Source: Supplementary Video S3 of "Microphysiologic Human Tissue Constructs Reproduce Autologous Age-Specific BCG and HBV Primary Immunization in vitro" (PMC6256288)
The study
The authors build human tissue constructs, a confluent layer of umbilical vein endothelial cells on a human collagen cushion. CD33+ blood monocytes from newborns or adults enter the construct and are cultured in autologous plasma, with or without adjuvants or vaccines, to study early immune responses in vitro.

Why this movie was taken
To view live cells within the matrix. It shows an un-fixed construct after 24 h of culture, focused about 50 µm inside; the authors call the filmed cells dendritic cells. Transmitted light, inverted microscope, single panel; no fluorescent marker is described. Pictures every ~15 s for about 10 min, compressed to ~15 s. Donor age and any stimulus are not stated for this movie. No scale bar or clock is visible in the frames supplied.

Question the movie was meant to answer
What do the live cells inside the matrix do over several minutes, in shape and position?

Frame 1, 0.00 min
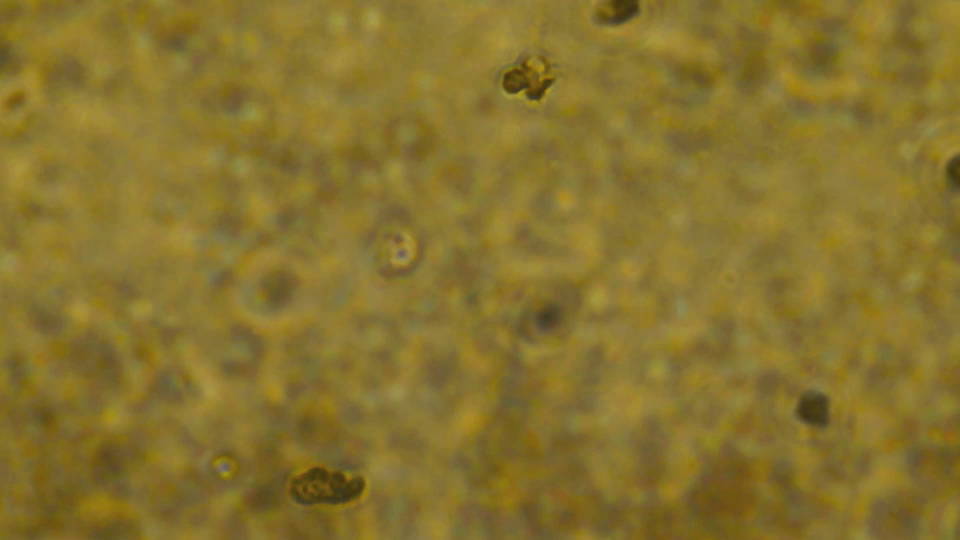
The scene is a small artificial tissue: human collagen topped by a confluent endothelial layer, through which CD33+ monocytes enter the matrix. In tissue, monocytes cross vessel walls in much this way; in comparable endothelium-collagen models, some mature into dendritic-like cells, often leaving again across the endothelium, while others stay as macrophages. After 24 h, the authors call the cells at this depth dendritic cells, but with no marker in the picture I can only say they are leukocyte-like. Leukocytes usually crawl through collagen in an amoeboid way: actin polymerization or pressure-driven blebbing pushes the front out, myosin II contraction pulls up the rear, and little adhesion is needed. Repeated frames will test whether these cells do that or merely change shape in place.

At the start the cells are sparse and mostly separate, and they differ in form. One carries several rounded lobes around its body, and another, farther off, is elongated and granular with a knobbly end, suggesting that their cortex is being pushed out unevenly. A third is compact, so it may be resting, or dying. Blurred, ringed cells lie above or below this plane, showing that the population is spread in depth. A single frame cannot tell active protrusions from the fixed blebs of a dying cell, or a small cluster from one lobed cell.

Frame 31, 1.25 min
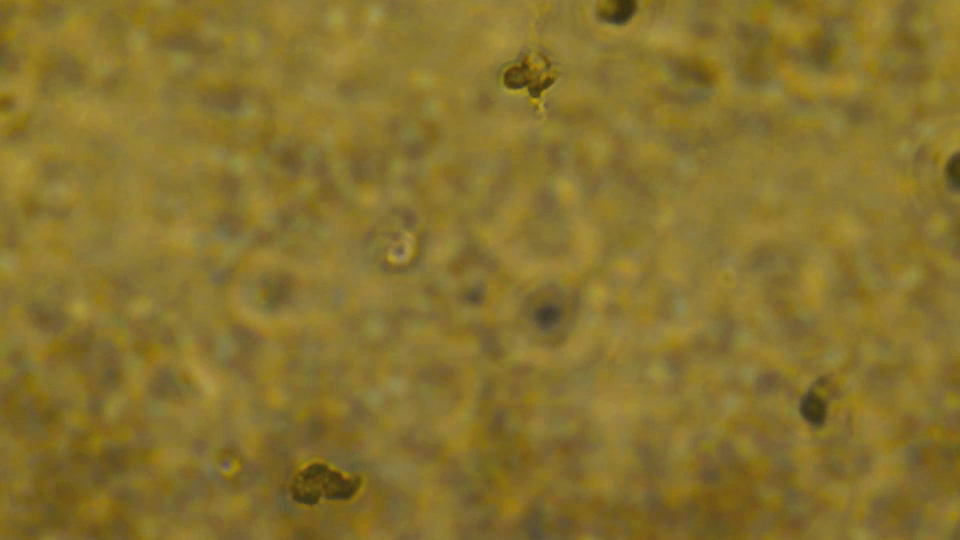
The cells are changing shape while staying where they are: they push out their edges without moving their bodies along. The multi-lobed cell sends a thin, beaded process into the collagen from about half a minute on, and it lengthens while the cell body holds its place. A fainter strand is visible on the opposite side by the end. So slender a process is probably actin-driven probing of the matrix or a dendrite being extended, though a retraction fibre or a strand of pulled collagen could look similar.

The compact cell, which I thought might be resting or dying, begins to bulge on one side near the end and now bears a paler lobe beside its dense body, which favours a living cell with a working cortex. The elongated cell has become two broader lobes with a notch between them, perhaps through local cortical contraction. The focus shifted in the last step, so these late changes in outline need confirming. Nothing yet shows crawling.

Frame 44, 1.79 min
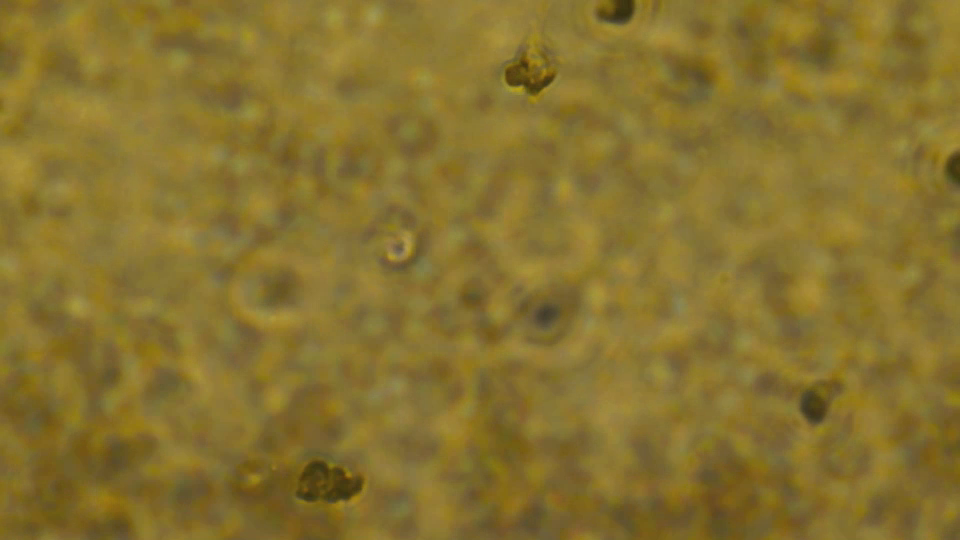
The cells keep remodelling their surfaces in place, and the multi-lobed cell now draws back a process it had just extended. Its beaded process shortens stepwise to a stub within about half a minute, while the opposite side narrows into a cone leading into the faint strand. So quick a reversal fits exploratory actin protrusion better than a stable dendrite: actin disassembly and myosin II pulling probably take the process back while the other side stays extended or attached. Part of it may instead have tilted out of focus.

The elongated cell gains a small neighbour. A ringed body, about a quarter of the cell's length across, has lain still nearly one cell length away since the start; it now loses its ring, turns bright and granular, and closes about a third of the gap. It may be a small cell or fragment moving by itself, or the tip of a thin process of the elongated cell. That cell keeps its two lobes, with small bumps on one.

The compact cell keeps its pale lobe, which now spreads outward, strengthening the case for real, though not necessarily healthy, cortical activity.

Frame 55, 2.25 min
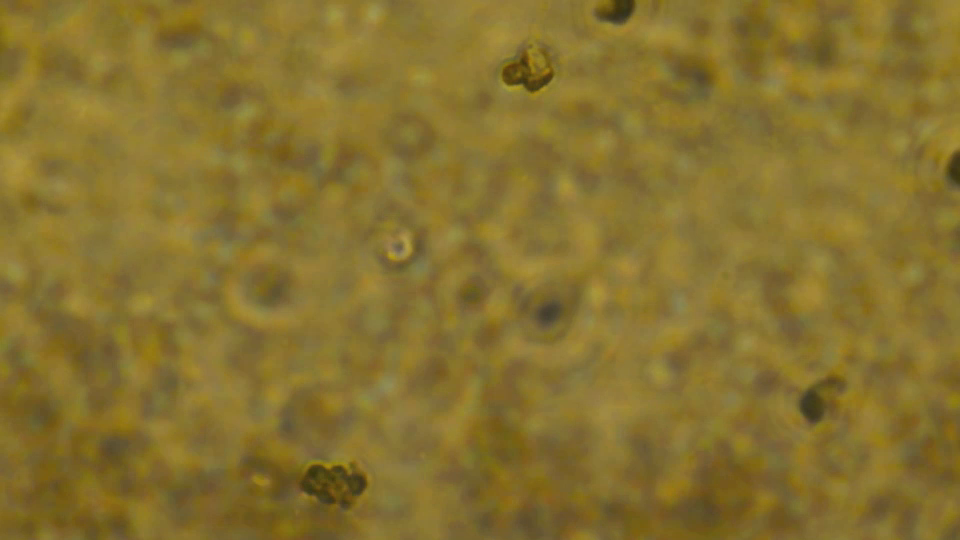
The cells keep turning over their protrusions, but not in step: one pulls in while another reaches out. The multi-lobed cell loses the last of its retracting stub, and its opposite cone rounds into a blunt lobe with the strand no longer visible, leaving a compact, three-lobed cell. My suggestion that this side stayed anchored therefore no longer holds, unless the strand has only left focus. Cortical actomyosin tension probably rounds up a tip once its actin support or matrix grip is lost.

The compact cell does the reverse: its pale lobe narrows into a curved arm reaching out from the dense body, which stays put. This directed lengthening looks more like actin-driven extension than a spherical bleb.

The elongated cell rearranges its bumps, its trailing-looking edge again drawing in while small knobs form on the other end. The body's shift is a small fraction of its length, so it could be the start of crawling or just reshaping.

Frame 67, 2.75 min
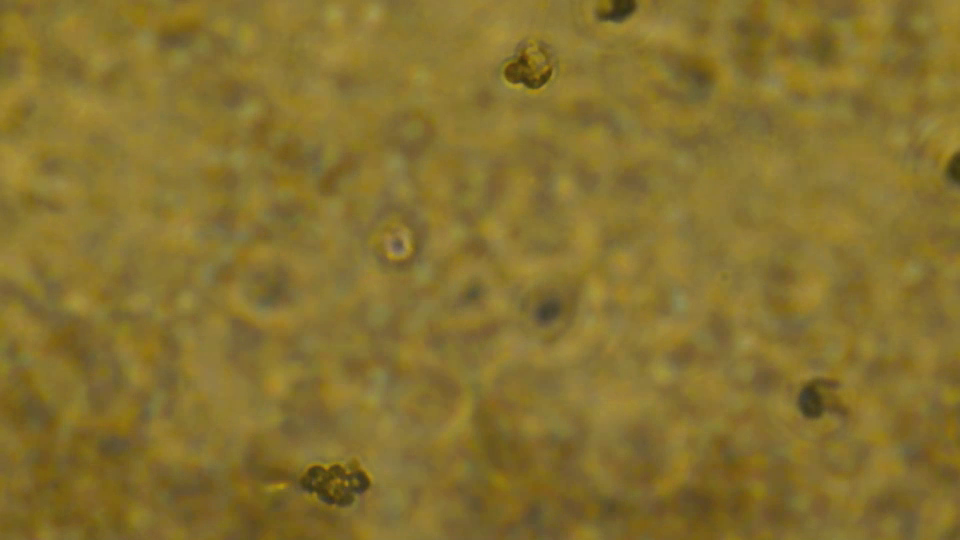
The compact cell now seems to probe the matrix in two directions. Its single curved arm gives way within about 15 seconds to two divergent prongs, one near the old arm and one angled away, and both persist while the dense body moves little. Actin assembly may have restarted at a second site, so the lengthening I called directed does not hold to one direction. A faint grey fill between the prongs allows another reading: they could be the two edges of one curved sheet. Monocytes in loose collagen extend such sheets, which look like arms or commas from one side (PMC4848558).

The elongated cell briefly pushes a knob from one flank, then loses it and ends as a cluster of rounded lobes. Such quick, rounded turnover would fit blebbing, though dying cells can also bleb. Meanwhile the small bright body beside it moves closer again, spreads at 2.50 min under a darker hood, and by 2.75 min is drawn out into a thread pointing at the cell. It is being pulled, or is itself crawling, toward the cell.

The multi-lobed cell stays compact and sends out no new process.

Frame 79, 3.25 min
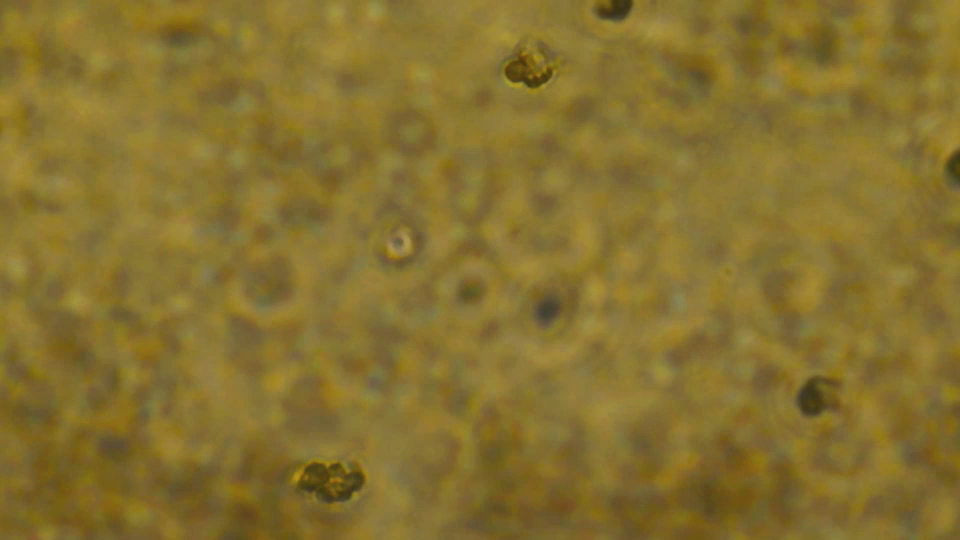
The elongated cell makes contact with the small body that has been approaching it. The body, stretched into a bright thread at 2.75 min, bridges the remaining gap by 3.0 min and lies against the cell's nearer end by 3.25 min. It has crossed nearly one cell length in about two minutes, while the cell itself moved far less. The cell may be hauling in an object by a thin process, as in the first step of phagocytic sampling; it may be withdrawing a process of its own whose tip was all I could see; or a small motile cell may have reached it. The picture cannot separate these.

The end in contact swells into a broad rounded lobe by 3.0 min while the other end tapers to a point, which has blunted by 3.25 min. Cortical contraction could be shifting cytoplasm between the ends. The outline's brief edge along its long axis is under a tenth of its length and largely reversed by 3.25 min, so it is not crawling.

The compact cell keeps one prong but shortens and bends the other. The multi-lobed cell's pale lobe flattens late and fine spikes appear beside it, perhaps new actin protrusions, though focus also shifts in that step.

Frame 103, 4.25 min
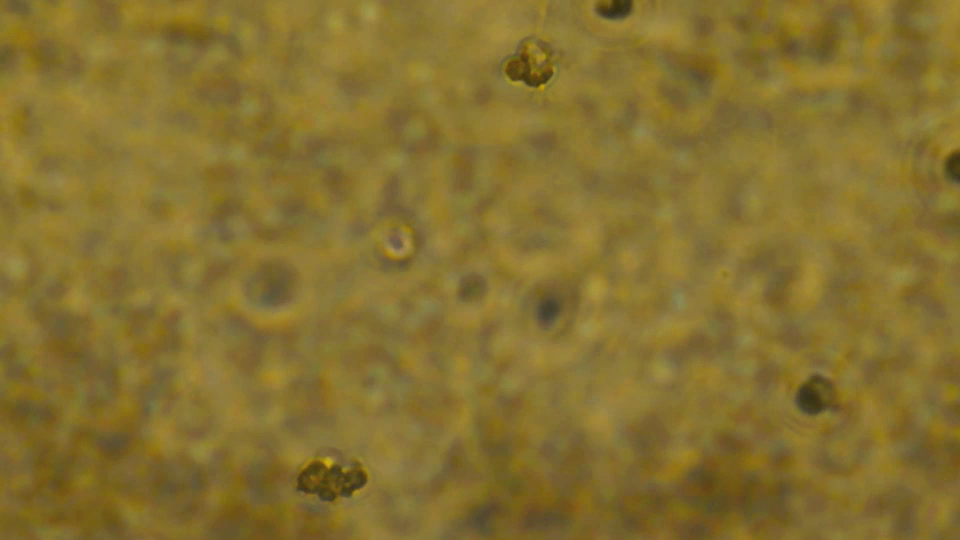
The multi-lobed cell reaches out again, this time from the pole opposite its first process. A thin, straight strand stands out there at 3.50 min, where none was clear a minute earlier, and by 4.25 min it runs nearly a cell length, to the edge of the view. A fine spike appears at the first pole at 4.00 min. Actin assembly has probably restarted at both poles, although the strand could also be a collagen fibre or a process coming into focus. Its flank spikes persist only weakly.

The elongated cell's captured-looking thread thins to a bright rim by 3.5 min and is gone from the edge by 3.75 min. A bright spot then lies inside the adjoining lobe; it could be the engulfed body, but bright gaps between lobes look similar. At 4.25 min a thin, translucent dome rises elsewhere on the cell, probably a bleb, membrane lifted off the cortex by pressure, though seen only once.

The compact cell draws in its two prongs, and at 4.25 min one arches over a pale area while a small tip remains of the other. That looks more like one curved sheet folding back than two separate probes failing, though focus shifts late.

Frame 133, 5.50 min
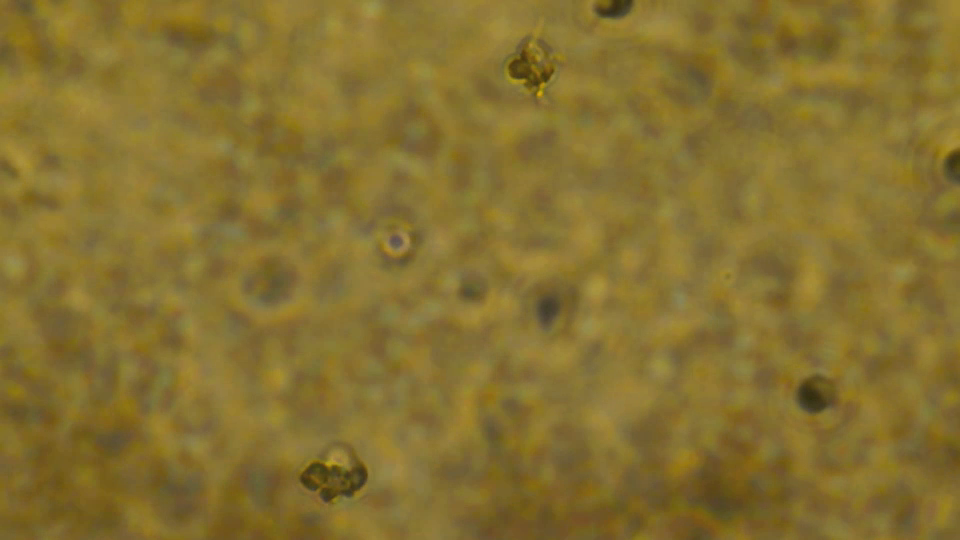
The elongated cell inflates a single smooth bleb while the rest of it stays put. The dome that I could not confirm at 4.25 min rises for about a minute, and by 5.50 min it is a rounded, translucent bubble about half as wide as the cell is long, above dark, granular lobes. Probably the membrane has come off a weakened patch of cortex and cytoplasmic pressure has pushed clear fluid into it, leaving granules and organelles behind. Typical blebs grow for 10 to 30 seconds and are retracted over one to two minutes as actin rebuilds beneath them (PMC4632591). This one fills more slowly and has not retracted, so a blister on a stressed or dying cell is also possible.

The multi-lobed cell is extended at both poles. Its long strand persists until about 5.0 min and then shortens toward the body, while a beaded process grows at the opposite pole, is longest at about 5.0 to 5.25 min, and then shortens. The two sides are therefore active together.

The compact cell's arched arm and small tip linger until about 5.0 min and then merge into a rounder, paler lobe. None of the three cells advances.

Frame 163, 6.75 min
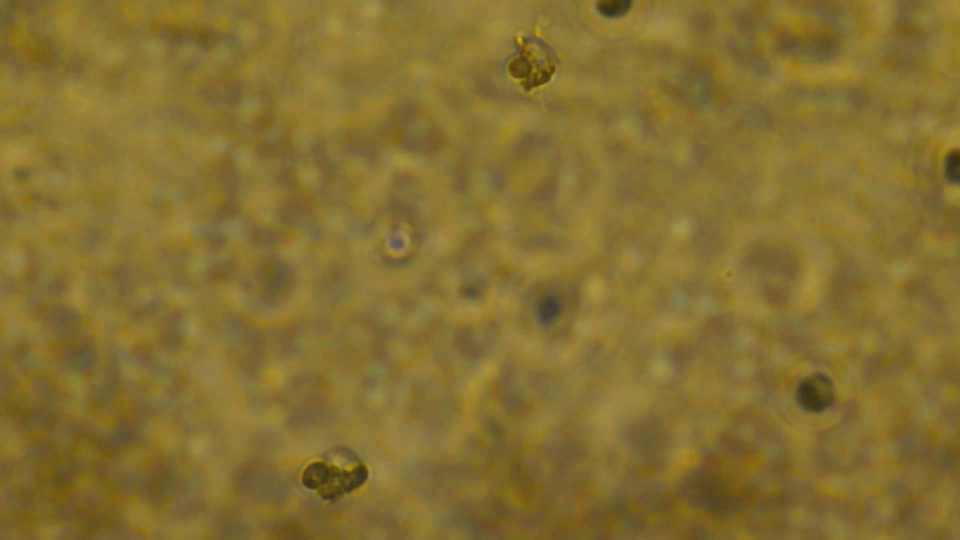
The elongated cell keeps its bleb but reshapes it. The clear bubble still stands up as a dome until about 6.3 min, then leans toward one side and lowers, and by 6.75 min it is a shallower, slightly textured cap over partly merged dark lobes. Some cytoplasm may have flowed into it, or a new cortex may be forming beneath its membrane, so this could be a slow start to retraction. A bleb lasting over two minutes still leaves stress or dying possible.

The multi-lobed cell first takes back both of its processes, then probes again at the strand's pole. Between 5.50 and 6.00 min the long strand shrinks to a stub as the beaded process opposite is drawn in, and a brief spike shows on one flank. From 6.25 min two short spikes stand out at the strand's pole, one of them beaded and close to where the strand had been. Loss of actin support at both poles, with renewed assembly at one, would explain this; focus drift could sharpen the spikes but does not readily account for the opposite retraction.

The compact cell rounds up as its pale lobe blends into the body. None of the three migrates.

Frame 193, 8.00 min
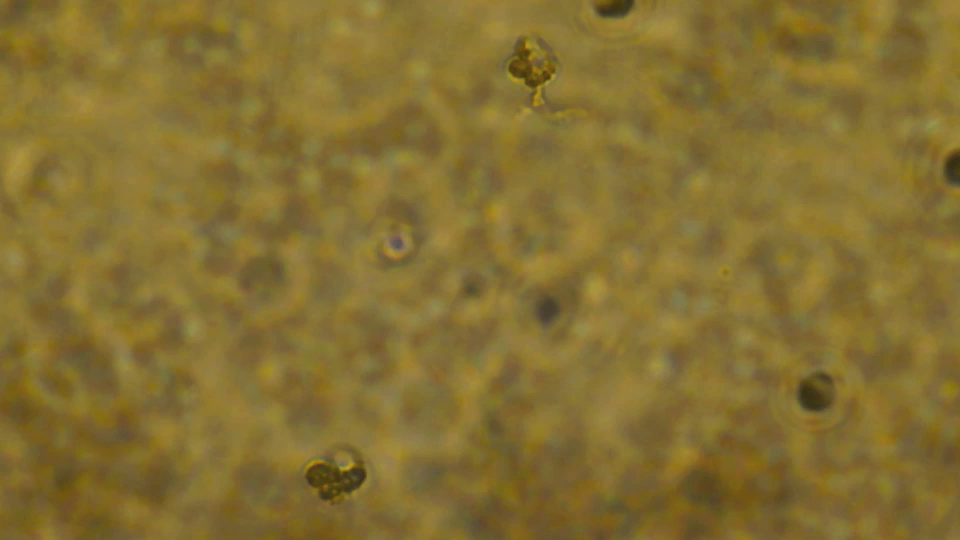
The multi-lobed cell turns back to its first pole and sends out its most elaborate process yet. The spikes at the other pole shrink to nothing by 7.75 min; meanwhile a stub at the first pole becomes a beaded stalk, and by 8.00 min it ends on a thin strand running crosswise, with one arm about a cell length long. The far parts came into view first: a pale, granular patch at 7.25 min and the crosswise strand by 7.5 min, before the stalk visibly reached them. The stalk may be meeting a fibre or a small object, as the elongated cell seemed to do earlier, or the far parts may be sections of the same process that were out of focus. The body does not follow, so any grip is not yet producing traction that moves the cell.

The elongated cell's bleb sinks a little further until about 7.0 min, tucked to one side, then rises again and by 8.00 min is a clear bubble between distinct dark lobes. This weakens my idea that retraction had begun: the bleb seems to have refilled or been tilted, not resorbed. The compact cell stays round and quiet.

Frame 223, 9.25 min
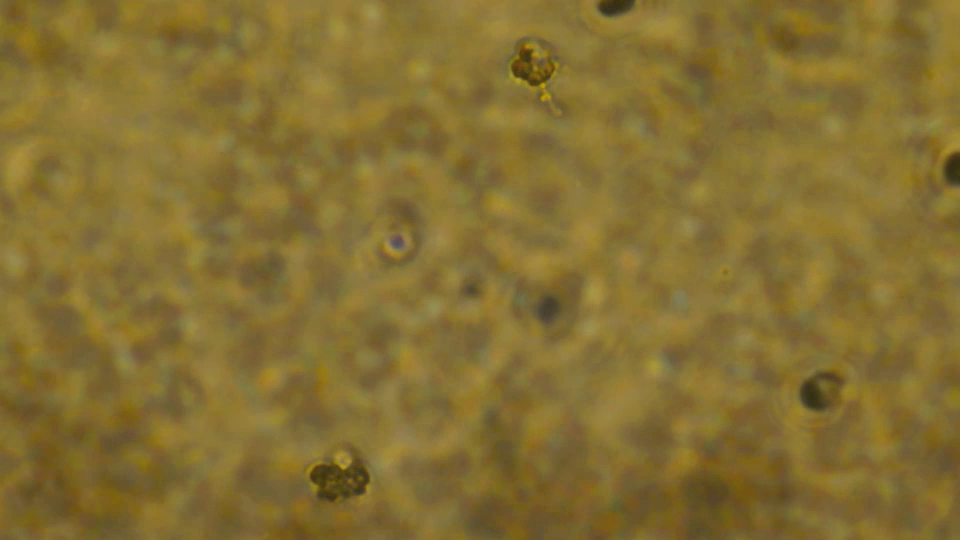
The multi-lobed cell simplifies its branched process into a single probe while its body stays put. The pale patch on one side of the stalk is nearly gone by 8.25 min, and the long arm on the other shortens by 8.5 min into an oblique, beaded stalk with a rounded tip, shorter again by 9.25 min. Losing one branch and keeping another fits selective actin disassembly and local retraction. The arm's free swing and shortening weaken the idea of a firm grip on a collagen fibre, although a fibre slipping out of focus could look similar.

The elongated cell's bleb holds its height: it is a clear, rounded bubble throughout, above lobes that finish closer together and knobblier. Cortical repair has therefore not visibly pulled it back some five minutes after it appeared. That is several times the one to two minutes usual for retraction (PMC4632591), so stalled repair or stress is more likely than a motility bleb.

The compact cell ends its quiet spell at 9.25 min with a pale, hooked lobe beside its dense body, probably renewed protrusion, though seen clearly only once. Still, none of the three crawls.

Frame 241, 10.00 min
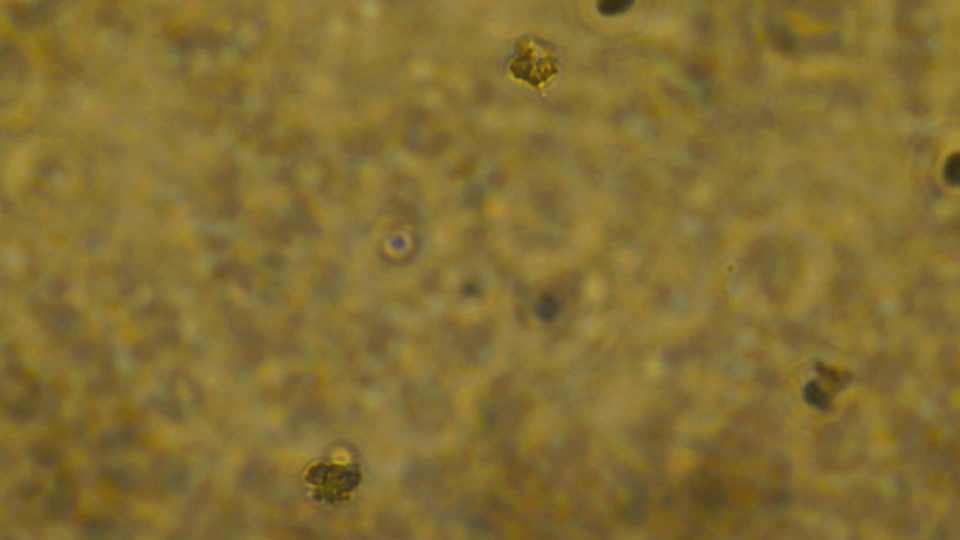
The multi-lobed cell takes back its last probe while the compact cell reaches out again, so protrusion keeps turning over cell by cell. The beaded stalk is a short stub by 9.50 min and little more than a point by 9.75 min, while its body stays put. So complete a withdrawal further weakens the idea of a firm grip on collagen, and probably reflects actin disassembly with myosin II pulling.

The compact cell's hooked lobe persists, is notched by 9.75 min and ends as a forked, paler arm. This supports renewed actin-driven protrusion, although a late focus change probably sharpens the fork.

The elongated cell draws in one end and becomes a shorter, knobbly body, about a quarter shorter than at the start. Its bleb stays clear and is as tall as at 5.50 min, so over this stretch the membrane has still not been pulled back; stalled cortical repair or stress is possible.

Over ten minutes, these three cells repeatedly reshape and probe without net migration. That shows active surfaces, but not dendritic-cell identity or good health in all three.

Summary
In this collagen matrix, leukocyte-like cells repeatedly rebuild their surfaces without travelling. Such movements usually reflect actin pushing membrane out while myosin II tension pulls it back; this movie shows the shape changes, not the molecules.

The multi-lobed cell extends a beaded process from about 0.5 min and withdraws it by 2.25 min. From 3.5 to 5.5 min it holds a long strand at the opposite pole, joined by a second process at the first pole near 5.0 min; both are gone by about 6.0 min. Short spikes follow at 6.75 min, then a branched-looking process at 8.00 min that shrinks to a point by 9.75 min.

The compact cell grows a curved arm by 2.25 min and two prongs by 2.75 min, folds them in between about 3.25 and 5.5 min, then extends a forked arm between 9.25 and 10.00 min.

The elongated cell reshuffles rounded lobes. Between 1.25 and 3.25 min a small body crosses nearly one cell length to reach it and is then lost from view. A clear bleb rises from 4.25 min, sags near 7.0 min, recovers, and is still full-sized at 10.00 min. The cells keep separate schedules.

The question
The movie answers the question partly. For shape, the answer is clear: the cells extend, retract and reshape within tens of seconds to minutes, as the compact cell shows at 0.00, 2.25, 6.75 and 10.00 min, and the multi-lobed cell at 4.50, 6.00, 8.00 and 9.75 min. This fits the authors' description of cells projecting dendrites and sampling, though uptake is not shown.

For position, none of the three followed cells migrates clearly. The multi-lobed cell moves with its surroundings, the compact cell differs from them by under a fifth of its diameter, and the elongated cell shortens by about a quarter, mostly by drawing in one end. Monocytes following a chemical gradient in collagen average about 4 µm per minute (PMC4848558), some 40 µm in this time and several cell diameters. Ten minutes in one focal plane cannot exclude slower crawling or movement in depth. Without markers, the movie does not establish dendritic-cell identity, viability or a response to any stimulus.

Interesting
First, the small body that closes on the elongated cell may be captured material, the tip of that cell's own process, or a separate small cell. The approach and contact are clear; engulfment is a guess. The patch that meets the multi-lobed cell's stalk near 8.0 min raises the same question. Fluorescent beads or labelled cell fragments, with a membrane dye and imaging in depth, would show whether these are uptake.

Second, the elongated cell's bleb lasts over five minutes, whereas blebs usually grow for 10 to 30 seconds and retract over one to two minutes (PMC4632591). It could mean failed cortical repair or early death. Imaging labelled actin with annexin V and a membrane-impermeant dye would separate these.

Third, the multi-lobed cell probes from both poles, sometimes together, and none of its processes clearly lasts much over two minutes. It may be sampling without settled polarity or firm grip. Dying monocytes also send out beaded strings, but these appear many at once and shed their beads (PMC4490561); here the processes are few and are taken back, which favours live probing. Three-dimensional imaging of actin and collagen, with Arp2/3 or formin inhibitors, would test this.

Fourth, the compact cell's two prongs may be the edges of one curved sheet, and its dense body stays distinct from its pale, changing part. It could be one cell with crowded organelles, or a live cell holding a dying one. Membrane, nuclear and apoptosis dyes imaged in depth would decide.

